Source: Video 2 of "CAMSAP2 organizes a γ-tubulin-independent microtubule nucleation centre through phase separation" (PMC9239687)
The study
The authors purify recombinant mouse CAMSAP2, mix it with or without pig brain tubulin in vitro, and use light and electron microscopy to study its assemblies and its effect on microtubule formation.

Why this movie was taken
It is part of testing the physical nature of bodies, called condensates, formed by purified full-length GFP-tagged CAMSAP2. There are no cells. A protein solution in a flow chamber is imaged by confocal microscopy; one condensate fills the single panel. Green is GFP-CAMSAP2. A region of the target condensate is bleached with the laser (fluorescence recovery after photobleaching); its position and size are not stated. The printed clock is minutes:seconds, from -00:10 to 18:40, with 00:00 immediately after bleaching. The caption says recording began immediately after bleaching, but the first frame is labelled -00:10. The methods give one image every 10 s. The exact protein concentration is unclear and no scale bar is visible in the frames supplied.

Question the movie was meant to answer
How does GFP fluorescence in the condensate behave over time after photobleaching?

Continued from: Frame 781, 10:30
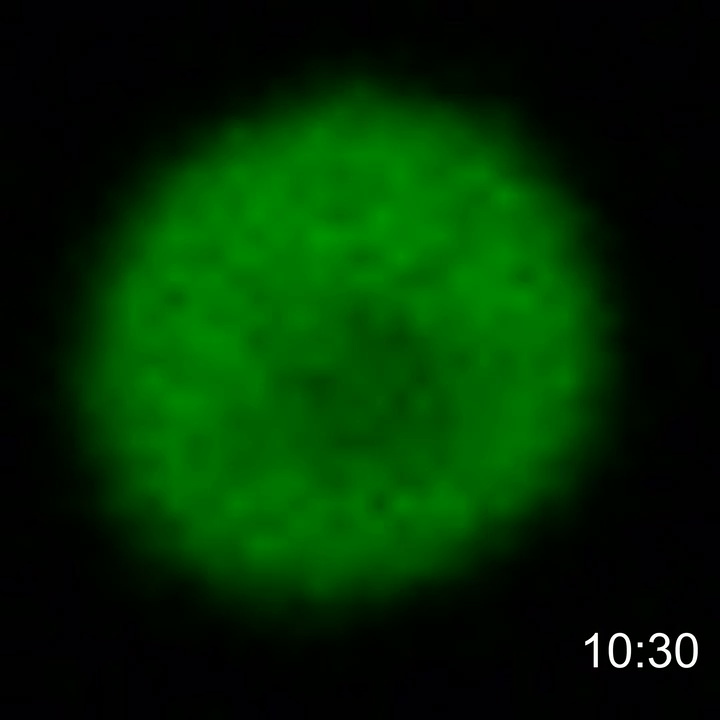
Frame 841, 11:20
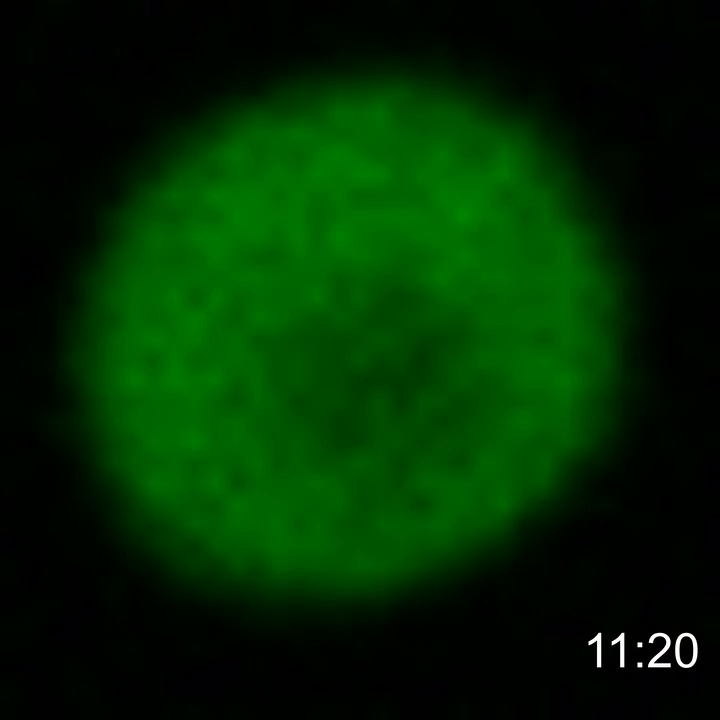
The CAMSAP2 condensate keeps its partial refilling but makes no clear further gain, so molecules near the bleached centre are still being replaced only slowly. From 10:50 to 11:20 the patch remains a broad, shallow depression that flickers in depth, darkest in the exposure that first carries the 11:10 label and lighter again in the next one.

In the last exposure, labelled 11:20, the centre is about a fifth darker, but the unbleached CAMSAP2 has dimmed by about 12% too and the body is abruptly about 4% wider. A loss shared by the whole body within about 10 s, with a wider outline, is a changed optical section and not bleached molecules gathering again, and it leaves the contrast between patch and surroundings only a little greater.

The lighter 10:30 exposure is repeated unchanged under 10:40, so the label probably switches late and that image is the 10:40 reading. Its modest lightening roughly held, without growing, until this last change of section. Occasional release from several contacts still fits, as does a held fraction alongside mobile CAMSAP2.

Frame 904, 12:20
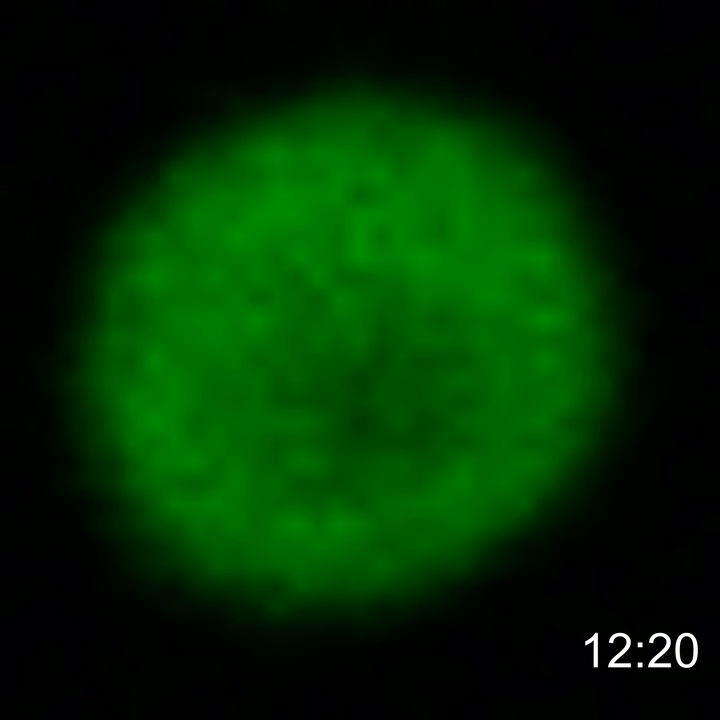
The CAMSAP2 condensate shows no refilling of its bleached patch that can be separated from changes in overall brightness, so replacement of molecules near the centre remains slow. The patch is at least as deep at 11:40 as at 11:20, then brightens somewhat through 12:10 and at 12:20. The unbleached CAMSAP2 brightens by the same proportion, so the contrast between the two does not narrow: the centre stays at a little over 60% of the surrounding level.

The body narrows by about 3% and shifts as it brightens, partly undoing the abrupt widening and dimming seen at 11:20. Permanently bleached GFP would not come back, and supply from solution should not lift the whole body while shrinking it within a minute, so a changing optical section fits best. The 11:20 image also persists unchanged under 11:30, and is probably the 11:30 reading.

The patch moves with the body, which again suggests a shift of the stage or condensate and not internal flow. Gradual exchange through long-lived contacts remains plausible, with or without a trapped fraction.

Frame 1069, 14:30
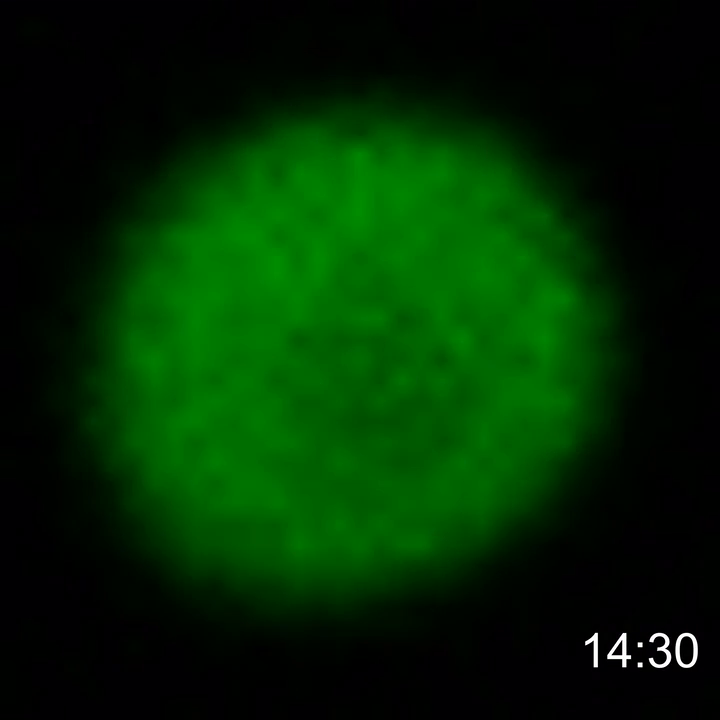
The CAMSAP2 condensate is probably still exchanging molecules across the bleached patch, bringing its centre closer to the surrounding signal. The patch remains a broad depression from 12:40 to 13:30, looks shallower at 13:50, and keeps a small darker core at 14:10. By 14:30 that core is hard to pick out. The centre has gained about a fifth while the unbleached CAMSAP2 stays about as bright as at 12:20, so this narrowing of contrast does not simply follow a brighter body.

The gain builds over many exposures, not in one. Over the same two minutes, though, the body narrows by about 4% and its edge grows softer, which is what a slow loss of focus would do, and blurred light from bright CAMSAP2 could partly fill the patch. How much of the gain is molecular therefore cannot be read from this interval alone.

Still, a patch that fell to a sixth of its signal at the bleach is now only about a quarter dimmer than its neighbours. Mixing over many minutes with the rounded outline kept fits a very viscous body whose weak CAMSAP2 contacts repeatedly release and re-form, although a held fraction is not excluded.

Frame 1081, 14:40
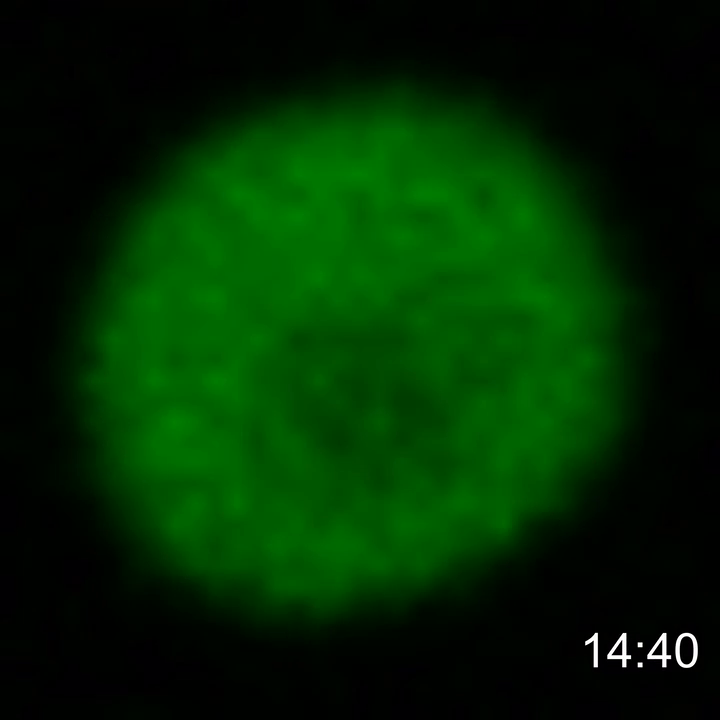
The CAMSAP2 condensate is visibly not yet fully mixed: in this exposure the bleached patch is again a distinct, broad depression in its original off-centre place. The unbleached CAMSAP2 has dimmed by about 11%, the patch has darkened by about 20%, and the body is abruptly about 7% wider and crisper-edged. Bleached molecules cannot gather again by diffusion, so the optical section has jumped from a blurrier plane, where bright CAMSAP2 out of focus had partly masked the deficit.

The new section closely resembles the one around 11:30 in body width and in the brightness of the unbleached protein, which allows a fairer comparison. The centre was then at about 60% of the surrounding level and is now at nearly 70%. That difference survives the change of focus, so CAMSAP2 has probably gone on exchanging during these three minutes, slowly. Many contacts probably last for minutes, and a sizeable held fraction remains possible.

The 14:30 image persists unchanged under 14:40 before this one appears, so the new exposure is probably the 14:50 reading.

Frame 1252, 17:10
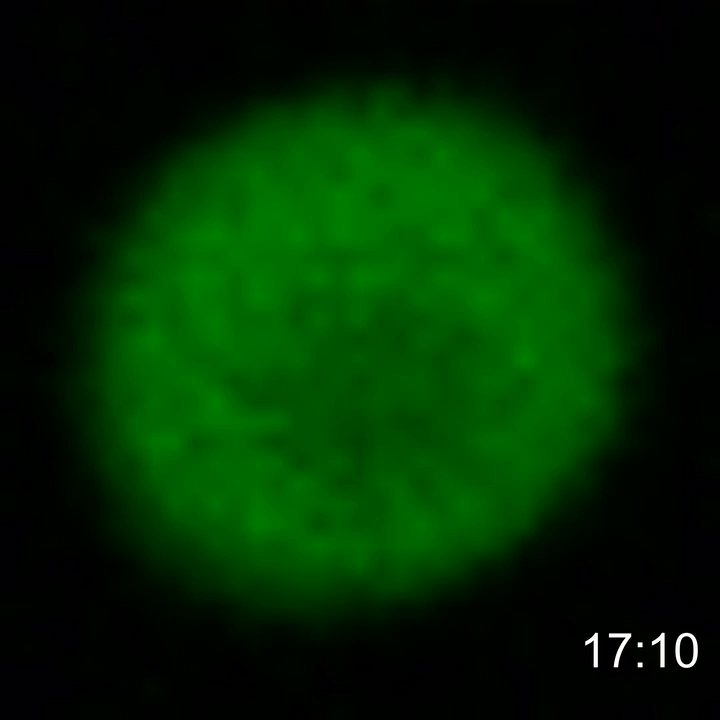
The CAMSAP2 condensate is still not fully mixed after 17 minutes, but its bleached patch has probably gained a little more signal. The patch stays a broad, shallow depression in the same off-centre place. Its centre holds at nearly 70% of the surrounding level through 16:00, then flickers upward to about 75% by 17:10. The surrounding protein is slightly brighter than at 14:40 and the body is almost the same width, within about 1%, so this small gain is harder to put down to focus than the one before 14:30. It is still not much larger than the flicker.

Bleaching has depleted the finite pool of bright CAMSAP2, so complete mixing with little supply from solution should leave the whole body evenly dimmer. A persisting local deficit instead means that bleached molecules remain over-represented there, either because they are still diffusing or because some are held. The rounded body shows no visible internal flow. CAMSAP2 contacts probably release often enough for partial exchange, but too rarely for mixing to finish within this time.

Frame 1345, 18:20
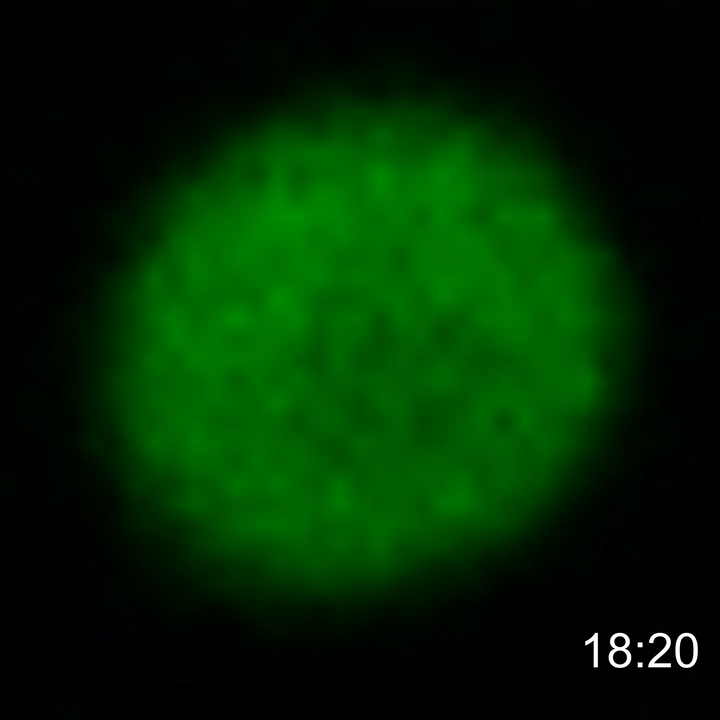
The CAMSAP2 condensate is probably still mixing slowly, and its bleached patch now differs only modestly from the surrounding protein. The patch is distinct at 17:20 and 17:30, then shallower by 18:00, and by 18:20 the deficit is a faint, broken-up depression in the same off-centre place, with its centre at about 80% of the surrounding level. The surrounding CAMSAP2 is about as bright as at 17:10, so the lower contrast is not simply loss of signal around the patch.

Several exposures share the shallower look, but the body also narrows by about 5% over the same period and its edge softens, as it did on the way to 14:30. Drift of the optical section therefore probably flatters this reading. Compared with that similarly narrow, blurred section at 14:30, the centre is about as bright now while the surrounding protein is about 6% dimmer, so the contrast has fallen only a little further.

Over 18 minutes, CAMSAP2 has behaved as a slowly rearranging material, probably because each molecule must release several contacts to move. The residual deficit still fits either unfinished diffusion or a held fraction.

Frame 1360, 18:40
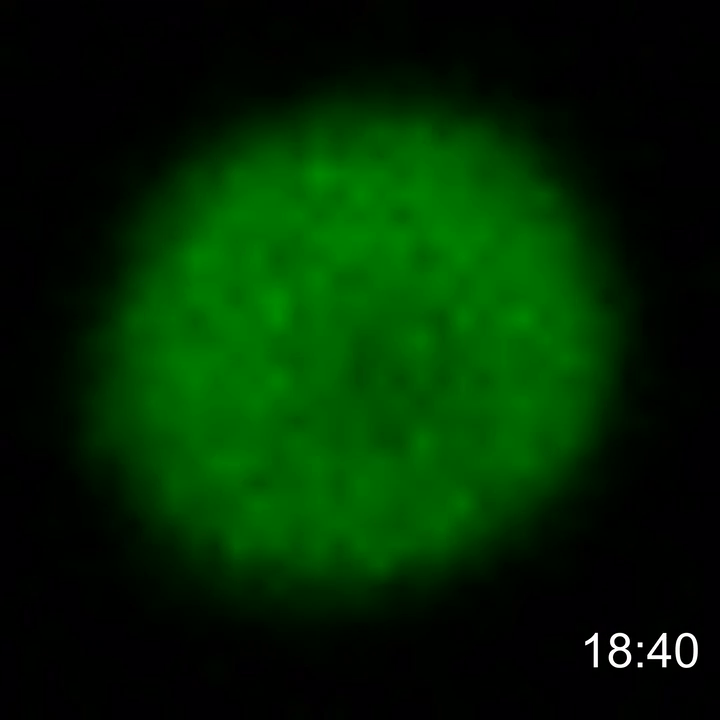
The CAMSAP2 condensate ends with its molecules substantially but not completely mixed. The one new exposure in this interval keeps the bleached patch as a faint depression in roughly the same off-centre place, within flicker as shallow as at 18:20. The body is still as narrow and soft-edged as at 18:20, so a shifted optical section could flatter both readings.

The whole body moves slightly, again fitting drift. Its small dark and bright spots rearrange, which suggests noise and not lasting internal structure.

Over nearly 19 minutes, the patch centre has risen from about a sixth to about half of its pre-bleach level, while the protein around it has lost more than a quarter of its own. The centre now stands at roughly three quarters of the surrounding signal, so about two thirds of the original contrast is gone. Contrast thus closed from both sides. A patch that gains signal while its surroundings fade is hard to explain if all CAMSAP2 were locked in place, and so slow a recovery is equally hard to explain for a freely flowing liquid. Probably each molecule moves as several weak contacts release and re-form. The remaining deficit could be unfinished diffusion or a held fraction of unknown size.

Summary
Purified GFP-CAMSAP2 forms a rounded, protein-rich condensate without cells or visible microtubules, probably held together by many weak contacts. At 00:00 the bleach leaves one off-centre patch, a little over a third of the body's diameter, at about a sixth of its earlier signal. The patch rises steadily to nearly 40% of the pre-bleach level by 01:20, then much more slowly, and ends at about half. Its margin softens while its place in the body hardly changes. Bright and bleached CAMSAP2 molecules therefore appear to change places over minutes, without visible internal flow.

The protein around the patch loses more than a quarter of its signal from 00:00 to 18:40, so the fading contrast comes from both sides. The movie also jumps: nearly every fifth exposure, or 50 s, the whole body shifts or changes width and brightness at once, notably at 02:20, 04:50, about 11:30 and about 14:50. These are changes of optical section, probably stage or focus corrections, and not events in the condensate. Similar sections compared across time still show recovery: the centre is at about 60% of its surroundings around 11:30 and nearly 70% around 14:50.

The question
The GFP signal returns slowly and incompletely. The centre goes from about 20% of the surrounding level at 00:00 to about 40% at 01:30, 60% at 07:00 and 75 to 80% at 18:40, so about two thirds of the contrast is lost in nearly 19 minutes. That supports CAMSAP2 mobility and argues against both a wholly locked solid and a freely flowing liquid. In the same study's fusion movie, two touching condensates merge and round up over several minutes (length to width from about 2.2 to 1.2), which also fits a material that flows slowly. For comparison, young condensates of the microtubule crosslinker MAP65 regained 60 to 65% within 2 min, and less as they gelled (PMC10367440), although spot size differs between such tests.

One condensate without a scale or a focus-corrected curve cannot give a diffusion coefficient, or separate unfinished mixing from a held fraction.

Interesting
1. Recovery has a fast start and a slow tail. Simple diffusion at one rate in a flat disc fits poorly: the first 80 s need a rate about five times that of the later minutes. In the first 40 s the whole section also brightens by several per cent, which lateral exchange cannot do. Molecules entering from above, below or solution, or reversible GFP dark states (PMC4169462), could supply it, as well as a more mobile CAMSAP2 population. The pattern is fairly certain, its cause is not. Bleaching a whole condensate, and testing an immobilised GFP control, would separate these.

2. The surroundings dim more than mixing can explain. The bleach removed about a fifth of the section's signal, so complete mixing should leave the body near four fifths of its starting level, yet CAMSAP2 far from the patch falls to about two thirds. Bleaching by repeated imaging, a deeper section, or both are likely. An unbleached neighbour imaged alongside, with z-stacks, would tell.

3. No brighter rim develops as the body dims, so fresh GFP-CAMSAP2 may enter from solution only slowly. Confidence is low, because edge blur could hide a thin rim. Adding CAMSAP2 in a second colour would test entry directly.

4. The body ends about 4% wider than it began, and was up to 14% wider in between. The abrupt width steps are changes of section, so growth or spreading on the glass is not shown. Volume from z-stacks would decide.

